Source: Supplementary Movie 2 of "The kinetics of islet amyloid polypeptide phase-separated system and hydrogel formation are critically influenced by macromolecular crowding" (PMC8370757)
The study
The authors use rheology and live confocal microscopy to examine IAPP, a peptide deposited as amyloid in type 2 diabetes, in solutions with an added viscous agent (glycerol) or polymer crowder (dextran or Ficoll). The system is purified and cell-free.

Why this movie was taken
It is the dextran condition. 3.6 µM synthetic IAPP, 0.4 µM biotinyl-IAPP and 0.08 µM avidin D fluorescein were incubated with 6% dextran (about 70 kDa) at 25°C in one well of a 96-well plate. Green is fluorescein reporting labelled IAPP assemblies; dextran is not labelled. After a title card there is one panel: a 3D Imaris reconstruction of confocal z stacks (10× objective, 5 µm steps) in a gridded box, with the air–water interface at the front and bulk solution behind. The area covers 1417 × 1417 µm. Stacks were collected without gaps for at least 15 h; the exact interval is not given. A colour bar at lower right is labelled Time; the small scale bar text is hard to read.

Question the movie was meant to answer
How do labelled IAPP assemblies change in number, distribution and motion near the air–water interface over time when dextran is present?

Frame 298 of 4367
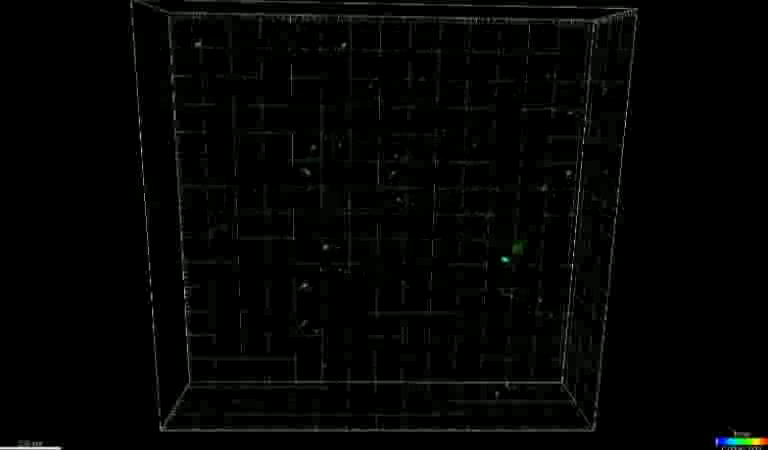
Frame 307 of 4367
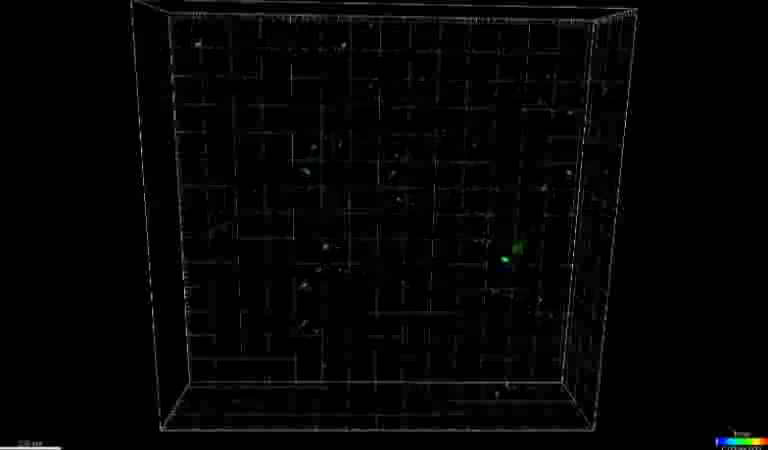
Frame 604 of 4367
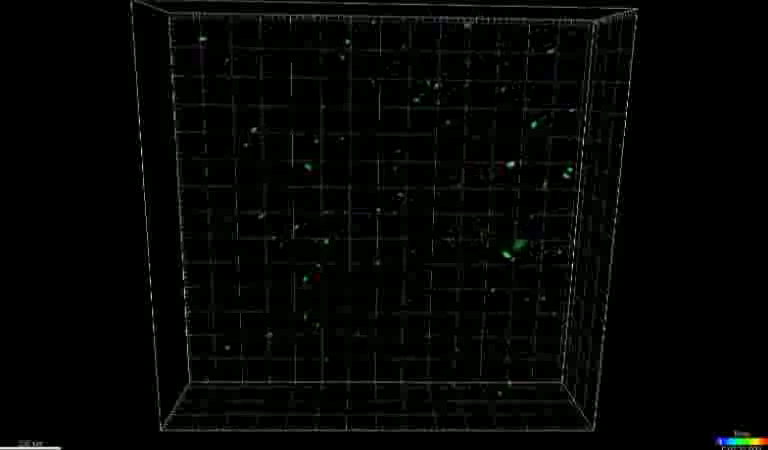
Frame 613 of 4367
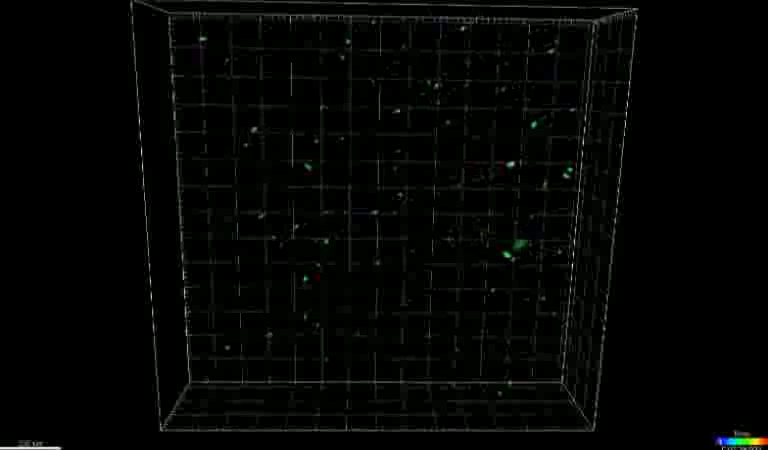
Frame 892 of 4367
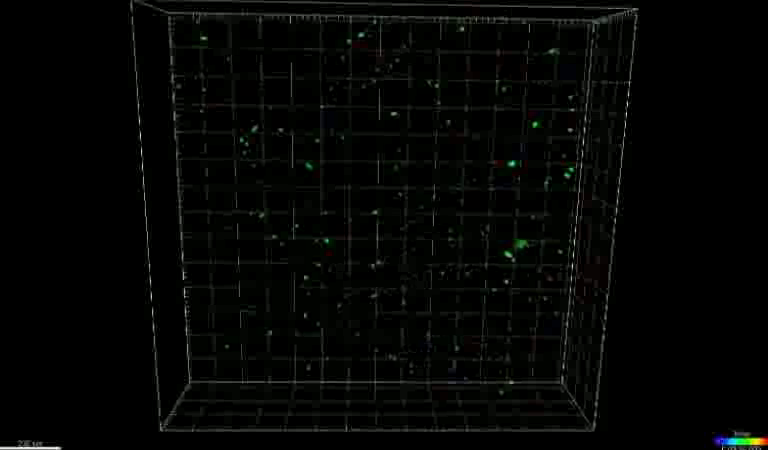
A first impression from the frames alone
Gliding assemblies slow and lodge among motionless ones. Seen: many incoming bodies travel at tens of micrometres per minute (if 15 h spans the movie evenly), slow, and then keep their sites for hours while others still glide past in projection. Established: a free body of a few micrometres in dilute dextran should keep following the flow and should wander by diffusion. Inference: the bodies may be captured by an IAPP film or sparse network too thin to see, so the stopping points would map an otherwise invisible layer. They may instead cross into still liquid or reach a solid or meniscus boundary.

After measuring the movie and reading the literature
Gliding amyloid clumps stop and stay put
In this movie, 19 of 27 tracked clumps of a diabetes-linked peptide glided in from one side and stopped at a spot that was still occupied over an hour later, most likely because a gel the authors already describe was forming, though what holds them was not tested.

The tests that would settle the cause could not be run: the movie is one rendered projection without depth, inert beads or an IAPP-free control. What follows separates what is seen from what is inferred.

Seen: labelled IAPP bodies enter from the right in a coherent stream and run to the lower left at about 35 um/min, if the movie spans 15 h evenly. Of 27 tracked gliders, 23 ended slow and 19 left a new spot still present about 1.3 h later; the time-reversed movie gave 0 of 5. The tracker favours stopping bodies, so this is not the fraction of all movers. In 14 of 18 analysed arrivals the speed collapsed within about 3.5 minutes.

Because blocks freeze between keyframes, I tested stillness across refreshed keyframes: 32 of 53, 64 of 78 and 96 of 126 spots were re-found, against 3-6% by chance. Over about 10 h only 25 of 55 bodies could be followed, and these creep about 10 um together. An affine drift explains that pattern, so it does not prove a connected sheet.

Two parts of the reading fail. Stop sites are no closer to older bodies than random points in dextran or Ficoll, and abrupt stopping is not general: 30 of 59 Ficoll arrivals slow more gradually.

Persistent stops recur in all 3 other movies, but only Ficoll is clean (69 of 119 forward, 0 of 47 reversed). In the glycerol and second dextran movies slow endings are also common in reversed time.

The best explanation is entrapment in a gelling IAPP network near the interface, about 60% likely and untested here. Passing into a still layer is the main rival, about 25%: the well was upside down and imaged from its edge, so settling and the meniscus may matter.

The main point is already in the source. It says mobile aggregates become progressively immobile, and for glycerol names entrapment in a forming hydrogel. Fig. 3 plots falling mean speed, and Fig. 7A shows a few movers among nearly still bodies from 2.6 h. Earlier work reports rapid IAPP gelling at the air-water interface, which might explain the 2 of 18 stops that precede the published bulk gel onset. The authors' earlier study with the same setup (reference 29) could not be read, so single arrests may be described there. What remains is a single-body description of a reported result, not a new phenomenon.

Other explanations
1. Bodies settle or drift from a moving layer into a near-still layer without specific binding: about 25%. For: depth cannot be read; the well was upside down, so gravity may bring bodies to a surface; 30 of 59 Ficoll arrivals slow gradually. Against: 14 of 18 dextran arrivals stop within about 3.5 min. It can coexist with capture, and only beads would separate them.
2. Solid wall or meniscus edge: about 10%. For: the stack starts at the well edge and the empty lower left has a curved border. Against: stops span x 177-569 and y 44-365, not one line; in Movie 4 the population moves as a field, though that is another well.
3. Compression ghosts or tracking bias: about 5%. For: frozen blocks and ghosts are visible and reversed-time slow endings are common in Movies 1 and 4. Against: re-finding across keyframes is 32/53 to 96/126, against 3-6% by chance.
4. Capture by visible older bodies: not supported in either movie tested (p=0.45 and 0.68).

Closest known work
PMC8370757 (source, opened in passages and figures): nearest. Same movies, same fate (mobile, then immobile, by gel entrapment), with averaged speed and vector maps. Left as new: only the single-body description (14 of 18 arrests within about 3.5 min; sites unrelated to visible older bodies).
PMC4989184 (opened in passages): interfacial shear rheology shows rapid gelling of 4 uM IAPP at the air-water interface. No particle tracking seen in the passages read, and no crowder.
PMC5745453 (not opened, search opening only): review of amyloid hydrogels.
Reference 29 of the source (same setup, IAPP alone, progressive immobilisation as quoted by the source) was not returned by searches and was not read, so single arrests may already be described there.

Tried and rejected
- Nearest-neighbour tracker: 21 tracks with mixed endings and some false turns; replaced by collinear-seeded tracking.
- Kymographs on straight paths: too coarse for most arrivals.
- Stop sites beside older bodies: rejected in dextran and Ficoll.
- Abrupt stopping as a general rule: rejected; 14 of 18 in dextran, 29 of 59 in Ficoll.
- Strict motionlessness: rejected; survivors creep about 10 um.
- Creep as proof of a connected sheet: withdrawn; an affine drift explains it and residual neighbour correlation is not significant (0.11, p=0.12).
- Depth from perspective: lodged bodies mostly lie within the rear-face outline and some movers start right of it, up to x=609; inconclusive.

